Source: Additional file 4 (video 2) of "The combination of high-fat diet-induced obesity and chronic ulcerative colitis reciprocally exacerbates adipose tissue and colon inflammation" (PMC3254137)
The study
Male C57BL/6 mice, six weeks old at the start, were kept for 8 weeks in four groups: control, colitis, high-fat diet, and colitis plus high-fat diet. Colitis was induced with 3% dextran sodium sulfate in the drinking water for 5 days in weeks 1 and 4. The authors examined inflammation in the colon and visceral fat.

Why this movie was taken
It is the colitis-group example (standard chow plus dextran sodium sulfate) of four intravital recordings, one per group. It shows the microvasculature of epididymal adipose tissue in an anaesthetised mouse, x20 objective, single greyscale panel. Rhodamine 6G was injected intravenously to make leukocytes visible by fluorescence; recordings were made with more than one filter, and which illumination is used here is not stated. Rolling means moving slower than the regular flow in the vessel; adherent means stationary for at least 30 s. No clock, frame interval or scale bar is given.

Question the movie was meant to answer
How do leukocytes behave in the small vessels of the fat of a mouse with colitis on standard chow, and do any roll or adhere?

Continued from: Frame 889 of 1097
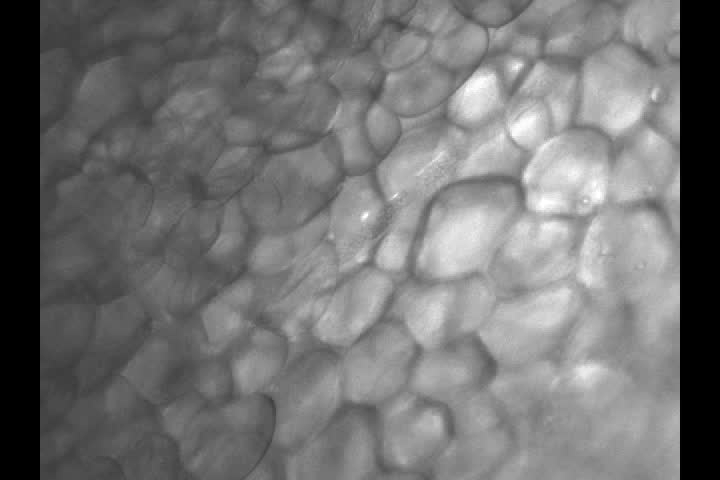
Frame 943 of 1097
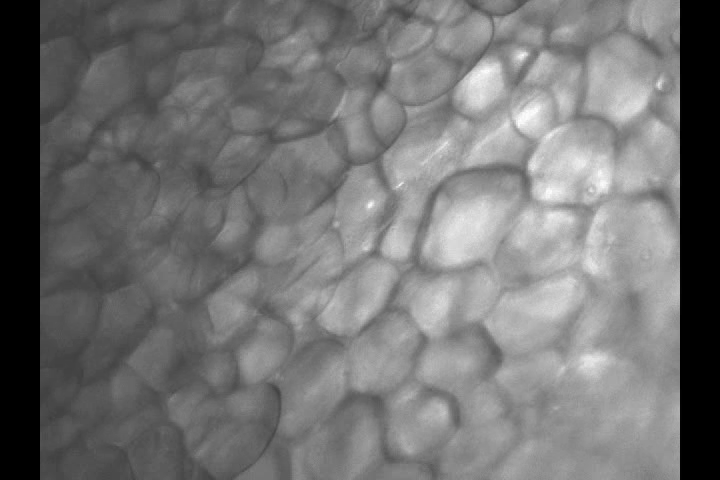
The fat lobule is carried back the way it came: it wavers gently through most of the interval, then takes its largest step at the end. The large angular adipocyte, its ringed neighbour and the small round adipocyte keep their contacts and move together, so this is still passive, probably a breath on top of slow settling.

The vessel's beading lasts through the rest and becomes finer at the step, while the narrow bright lines along its edge stay about as strong as before and so look more prominent. This fits a small change of depth or image smoothing, not an exchange of one layer for the other. The remaining grain is still replaced from one image to the next, so blood has not stopped.

The compact bright body beside the lower stretch persists and moves with its surroundings; its identity stays open. No cell is seen rolling or newly stopping.

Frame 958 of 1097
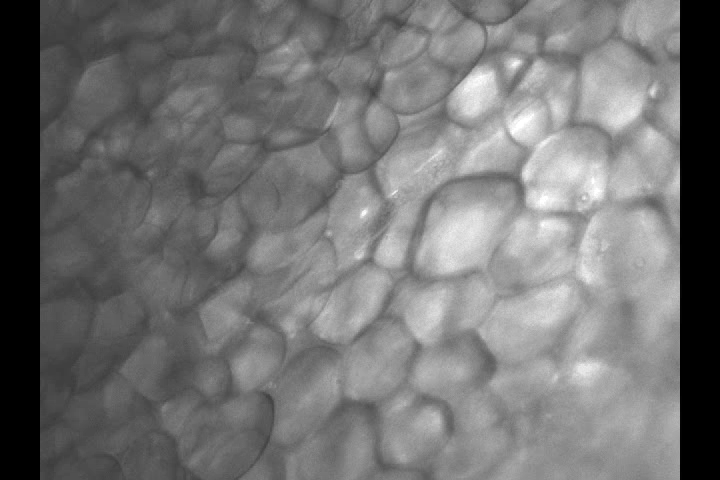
The fat lobule reverses its last displacement, recoiling quickly at first, then settling a little further. The large angular adipocyte, its rounded, ringed neighbour and the small round adipocyte travel together by nearly the same amount and keep their contacts, so the pad is still being moved passively, probably by breathing.

With the first recoil, coarse beading returns along the vessel beside the angular adipocyte, and the dark lower stretch becomes grainier and more distinct. The narrow bright lines remain beside the beads, so wall fibres and lumen are both at least partly in focus. The bead pattern differs completely between images while the lines hold still. That contrast fits red cells streaming past a fixed wall, although none can be followed to give a direction.

The compact bright body beside the lower stretch moves with the fat cells. It keeps its place just outside the stream, and no cell is seen rolling or newly stopping.

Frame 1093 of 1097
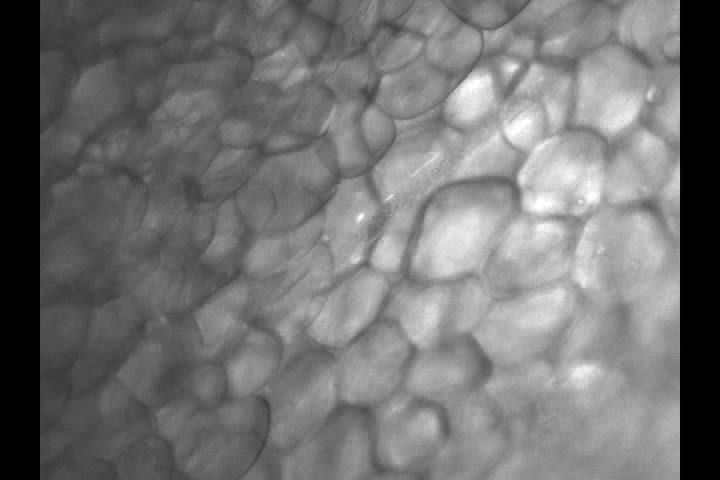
The fat lobule swings to and fro over this interval with little net change: it wavers, creeps sideways past the midpoint, then is pushed sharply three times near the end, around frames 1051, 1067 and 1083, springing back each time. The large angular adipocyte, its ringed neighbour and the small round adipocyte move together and keep their contacts. These pushes come much closer together than the earlier strong ones. Breathing may have quickened, perhaps as anaesthesia lightened, but images this sparse can distort a rhythm and handling is possible.

The vessel keeps its beading beside the angular adipocyte through these swings, and its dark, granular lower stretch persists. The beads are replaced between images to the end, so blood continues to flow, with no direction readable and no visible pause.

The compact bright body beside that stretch stays fixed to its surroundings, as it has since the start, just outside the moving grain; without a clock, the 30-second test cannot be applied. As the movie nears its end, no rolling or newly arrested leukocyte has been identified. Because leukocytes may be invisible in this contrast, that is no evidence that colitis leaves these vessels uninflamed.

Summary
Epididymal adipocytes store lipid, while small vessels between them carry fatty acids, hormones and blood cells. In inflamed venules of other tissues, endothelial selectins slow leukocytes into rolling and integrin ligands then hold them; neither step was seen here.

A straight, finely beaded strip beside the large angular adipocyte is a perfused vessel, about a fifth as wide as that cell. Its grain was replaced between successive distinct images in every interval from frame 1 to 1097, nearly twice as strongly as texture in the fat alongside, while bright lines on its edge held still. Red cells are the likeliest source. The same renewal continued past the small round adipocyte, so one vessel passes that cell at another depth. About 140 distinct images, each held for about eight frames, are too sparse to give flow direction or speed.

The fat moved passively. Brief pushes that sprang back, mostly 55–70 frames apart or near twice that (frames 75, 143, 199, 269, 395, 449 and 521), are probably breaths; three came closer together near frames 1051–1083. Slow drift was added, strongest around frames 585–640. Cells near the vessel kept their contacts, while fat in the dimmer part slipped slightly against them, mainly between about frames 440 and 655. Flow continued through all of this.

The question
This movie shows flowing blood but does not answer whether leukocytes roll or adhere. I identified no leukocyte rolling or newly stopping. A bright, leukocyte-like body moving slowly along the vessel over several images should have been detectable; a faint, dark or fast one would not.

A compact bright body beside the dark lower stretch stayed fixed from the first image to the last. It brightened gradually between about frames 400 and 640, probably through focus, and its centre lies just outside the moving grain. It is more likely a refractile particle or a cell in the tissue than an intravascular adherent leukocyte, and without a frame interval the 30-second test cannot be applied.

The contrast is refractive, with dark adipocyte rims, whereas the companion recordings show bright outlines and compact bright bodies on darker fat. Rhodamine 6G-labelled leukocytes are normally counted under fluorescence (PMC4010495), so leukocytes may be present but unseen. In acute dextran sodium sulfate colitis, cytokine expression rose in mesenteric but not epididymal fat (PMC3873328), so quiet vessels here would be plausible in this depot, but this movie supports neither inflamed nor uninflamed endothelium.

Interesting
Adipocyte sizes differ widely, with small round fat cells beside much larger ones near the vessel (frames 1 and 841). Small cells could be newly differentiated or lipid-depleted, perhaps through colitis-related weight loss. Against a direct colitis effect, acute colitis shrank mesenteric adipocytes but left epididymal histology unchanged (PMC3873328); chronic colitis could differ. The size difference is fairly clear, though optical sectioning exaggerates it; the cause is a guess. Whole-mount perilipin staining, volume measurement and lineage tracing in control and colitis mice would test this.

Fine bright lines run along the vessel and across a small adipocyte (frames 841 and 943), visible together with the flowing grain. They could be wall or perivascular collagen, normal or remodelled. I am moderately confident that they are fibres, but not that they are abnormal. Second-harmonic imaging and collagen staining in both groups would tell.

Ring-like bodies lie on or beside several adipocytes and move with them (frames 97, 778 and 1093). They may be small lipid droplets or resident or infiltrating leukocytes outside the vessel. They are real, tissue-fixed objects, but their identity is uncertain. Neutral-lipid dye with CD45 and F4/80 labelling would separate these possibilities.

